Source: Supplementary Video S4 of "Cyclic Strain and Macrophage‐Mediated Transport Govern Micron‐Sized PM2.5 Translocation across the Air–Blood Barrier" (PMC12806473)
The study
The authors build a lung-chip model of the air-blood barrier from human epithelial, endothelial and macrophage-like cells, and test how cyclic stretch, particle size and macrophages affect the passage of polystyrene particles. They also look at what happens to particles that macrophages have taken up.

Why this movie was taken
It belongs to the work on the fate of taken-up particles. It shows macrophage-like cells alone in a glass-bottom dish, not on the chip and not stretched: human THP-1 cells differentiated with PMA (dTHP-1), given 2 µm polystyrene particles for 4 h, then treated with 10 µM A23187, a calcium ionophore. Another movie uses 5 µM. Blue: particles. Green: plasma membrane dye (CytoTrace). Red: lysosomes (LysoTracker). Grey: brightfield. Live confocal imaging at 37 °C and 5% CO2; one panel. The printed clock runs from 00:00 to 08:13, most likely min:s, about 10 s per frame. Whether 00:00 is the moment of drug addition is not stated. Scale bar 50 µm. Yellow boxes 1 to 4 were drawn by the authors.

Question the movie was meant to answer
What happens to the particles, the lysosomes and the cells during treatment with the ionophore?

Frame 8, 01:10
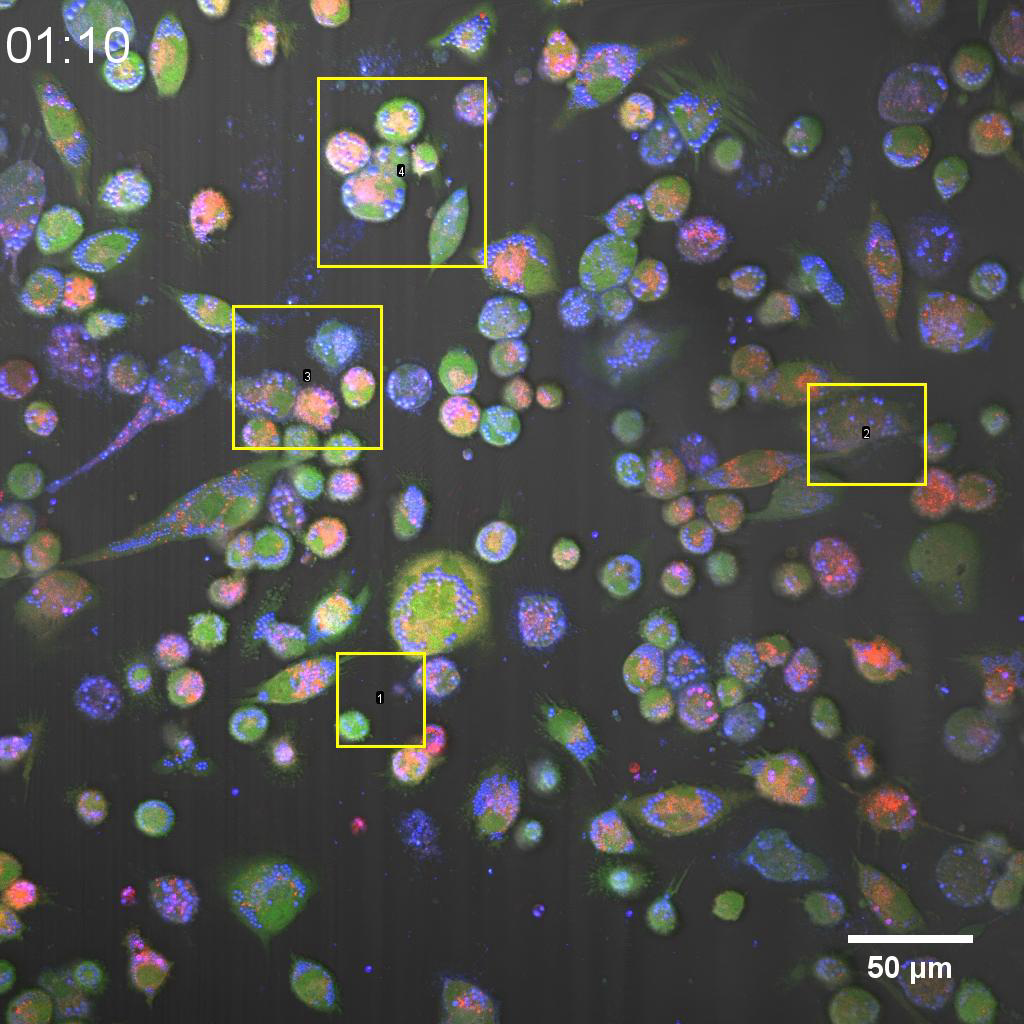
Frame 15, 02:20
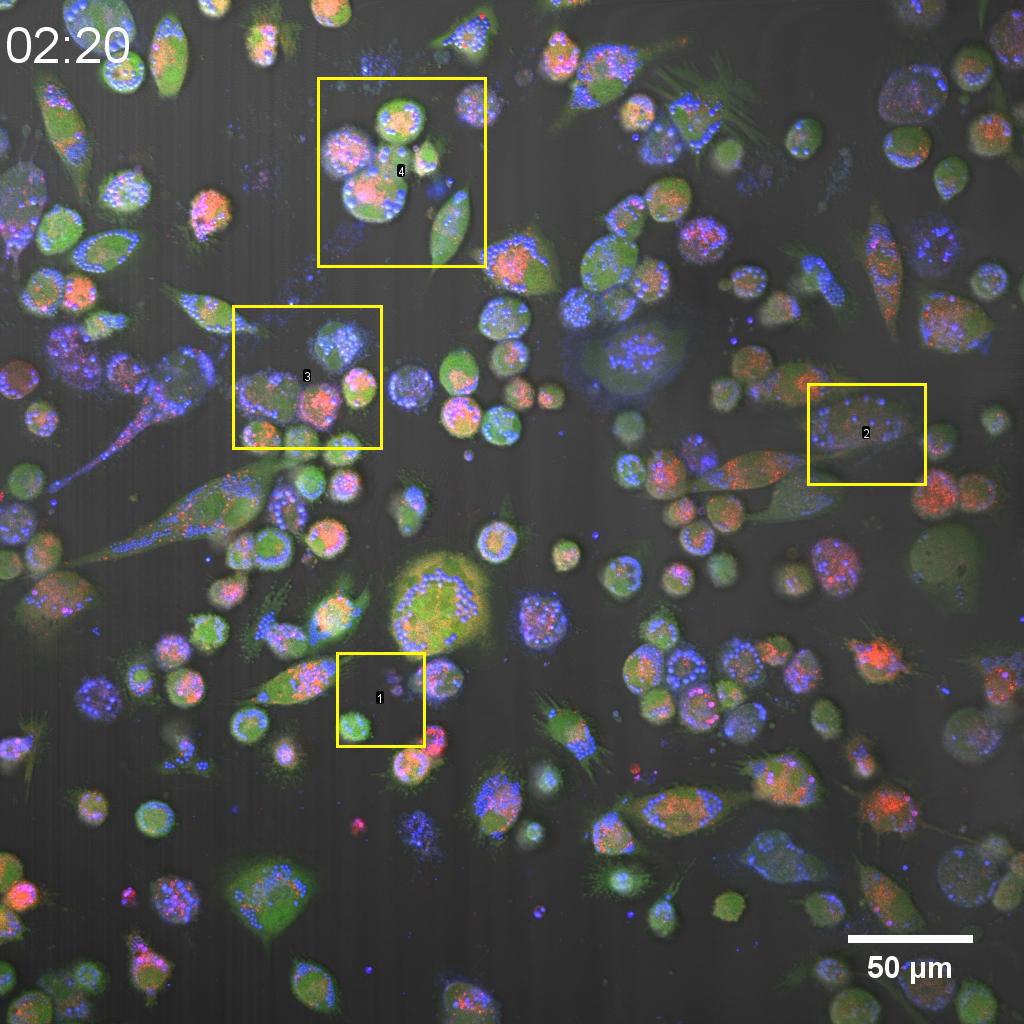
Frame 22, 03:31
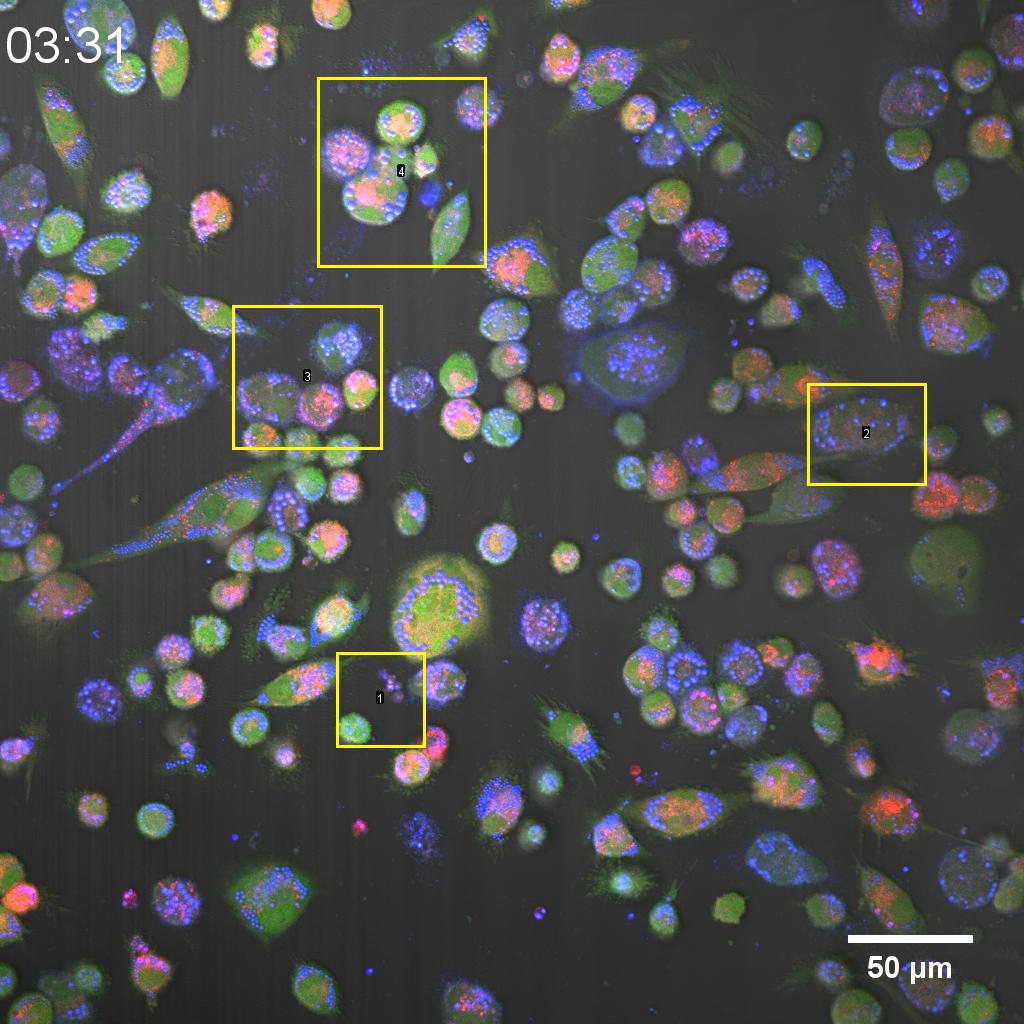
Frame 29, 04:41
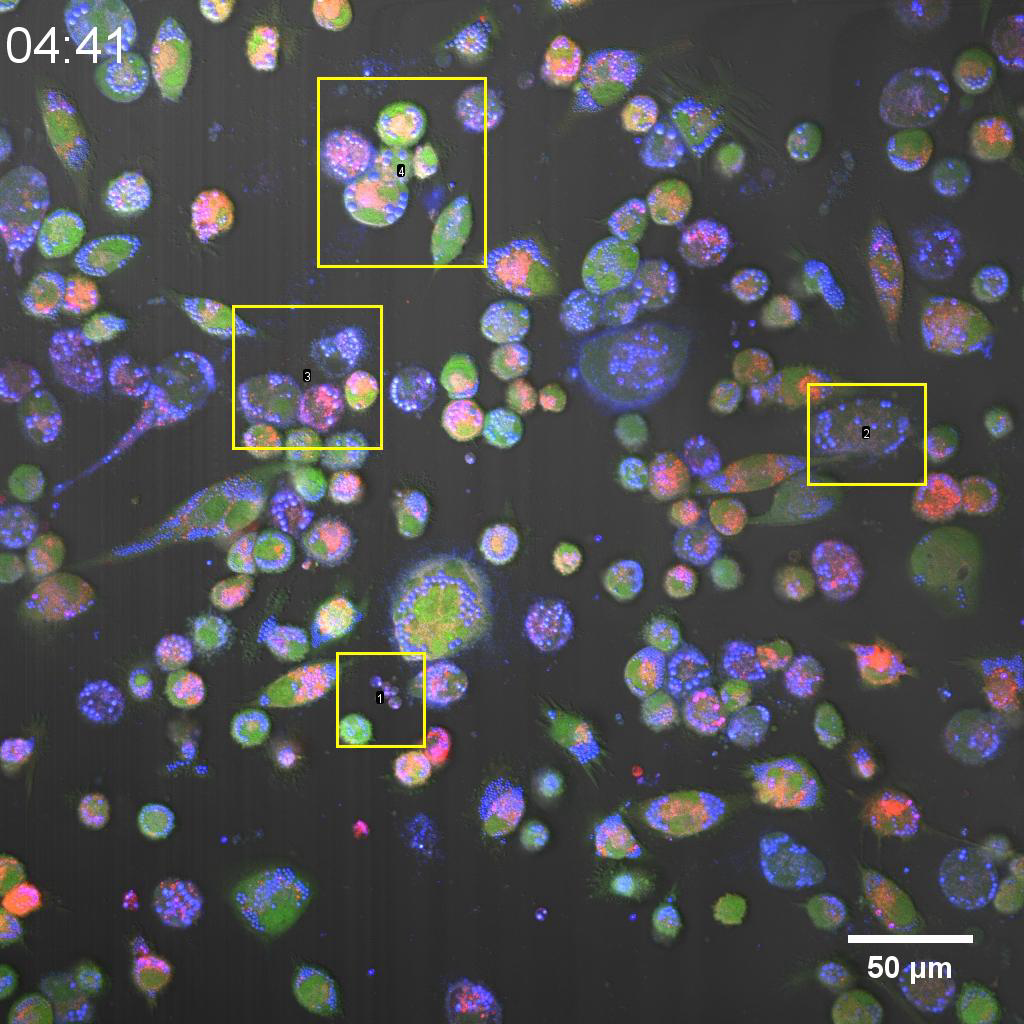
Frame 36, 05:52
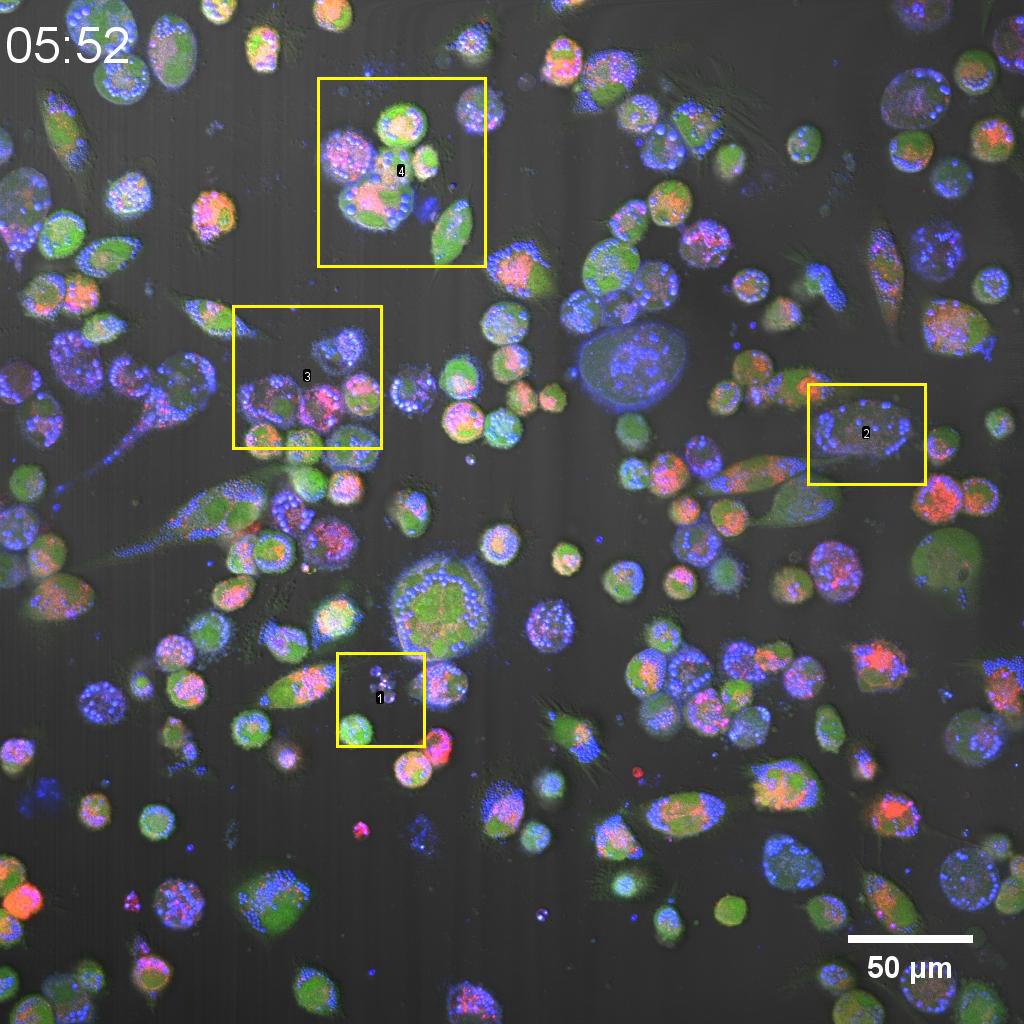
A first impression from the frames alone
A LysoTracker-positive vesicle cluster builds stepwise beside one cell and stays in place for about seven minutes. Frames: a blurred spot beside the cell by 01:10 becomes two bodies by 02:20, at least four by 03:31, then ring-shaped bodies. The cluster stays beside the same cell, while LysoTracker-negative particles appear and shift nearby. A faint haze lies on that side of the cell already in the first frames, so a pre-existing structure inflating or coming into focus is possible. Inference: staying in place while loose clumps drift suggests tethering to the glass, to a thin process or to the cell. Candidates are expelled acidic compartments, shed blebs carrying lysosomes, or vesicles swelling on a retraction fibre. Cargo leaving inside a membrane would be a different route from exocytosis of bare beads.

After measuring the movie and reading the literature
A bead-and-vesicle clump appears, then drifts away
A clump of round bodies, partly marked by the acid-compartment dye, really does appear beside one macrophage after the calcium drug, but it turns and drifts away from the cell instead of staying put, and the film cannot tell whether that cell released it or it floated into view.

Two limits come first. The origin of the cluster cannot be tested here, because no z-stack or vehicle movie is supplied; and my direct test for entry into focus came out unclear. Normalised edge slope rises plainly in only 1 of 7 arrivals, box 4, and is nearly flat for the box 1 cluster; a tighter window rose, but I had changed the window midway.

What is seen is one event beside one cell. The place is empty in frames 1-5, a spot appears at frames 6-8, and two, three and then four bodies are resolved, some as rings about 5 um across. Red excess is weak but above free beads on average, and fades by frames 43-50. The early haze remains at its own position and is not the seed.

The claim that it stays in place fails: the cluster moves about 13 um away relative to the field, while the cell edge barely moves. The claim that it builds stepwise is undecided. After frame 22 the end-to-end span is constant at 24-31 px, but the chain bends by about 20-30 degrees, and most turning falls where the printed label hides part of it. During frames 8-22, when bodies are added, I have no test that separates growth from coming into view.

I lean, at about 55%, towards an already assembled loose clump that drifts into view. All 7 arrivals I followed in S3 and S4 appear dim and brighten within frames, and 3 of 7 appear over glass, not touching a cell. In S3 a bead clump with red spots is outside cells from the first frame, its red also fading. Against this, the S3 lower clump appears at a cell edge and moves off it, and the box 1 cluster first appears about 4 um from a blebbing cell with weak signal in the gap. Shedding by that cell keeps about 30%. Neither cause is shown.

The authors box this event as successful exocytosis and describe extracellular particles with lysosomal membranes; Figure 5C shows such particles and, separately, blebbing. Supplementary captions S1-S9 do not cover the assay. THP-1 cells shedding strings of round bodies is known under apoptosis (PMC4490561). What is left as new is small: ring-shaped bodies larger than a bead, in a loose drifting chain, in one event. The useful caution is limited to this box: the pixels do not demonstrate release of single beads by exocytosis.

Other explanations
1) Shed by the adjacent cell as blebs or large vesicles with beads or lysosomes, partly above the plane (about 30%). For: 4 um gap, clear bleb on that side from about frame 10, movement away, and stepwise count at frames 8-22. Against: no body is seen leaving, and the edge moves only about 5 px.
2) Authors' reading, exocytosis of particles with lysosomes (about 10%). For: supernatant fluorescence rises with 5 uM drug (Fig. 5D), a bulk measure. Against: several bodies are larger than one 2 um bead and joined; no fusion step is seen.
3) Tethered or swelling on a fibre (about 4%). Against fixed tether: 13 um drift and the haze left behind. Slack tether not excluded.
4) Focus creep over a static structure (about 1%). Against: drift opposite to the field in x.
Compression and chroma blocks make red in single bodies unreliable.

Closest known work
Nearest: PMC12806473 (source, opened). It marks this very event and reports extracellular particles with lysosomal signal; left over are only the ring bodies larger than a bead, the loose chain and its drift, in one event.
PMC4490561 (opened in part): dying THP-1 monocytes form beads-on-a-string that shear off as apoptotic bodies. Same cell line and shape; differs in UV or serum-free trigger, ~90 min to blebbing, no ingested beads.
PMC6288192 (opened in part): THP-1 apoptotic disassembly over hours; no ionophore or particles.
PMC3918691 (opened in part): ionomycin-driven shedding from lymphoma cells; particles of 0.1-1 um.
PMC12540046 (opened, commentary): free organelle-rich vesicles ~10 um; single, no beads.
PMC3931818 (abstract only): shedding and lysosomal repair after toxin damage.

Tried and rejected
Haze as seed: rejected. Field drift as cause: rejected. Red as pure display artefact: rejected on averages only. Entry into focus by edge slope: positive in box 4, not shown for this cluster. Rigid-body claim: weakened to constant span with bending. Whole-field tracker a check returned nothing; a check works but is noisy near cells, so the 7 arrivals are hand-picked and no rate is claimed. My first draft called this an artefact; the edge-slope result does not allow that.

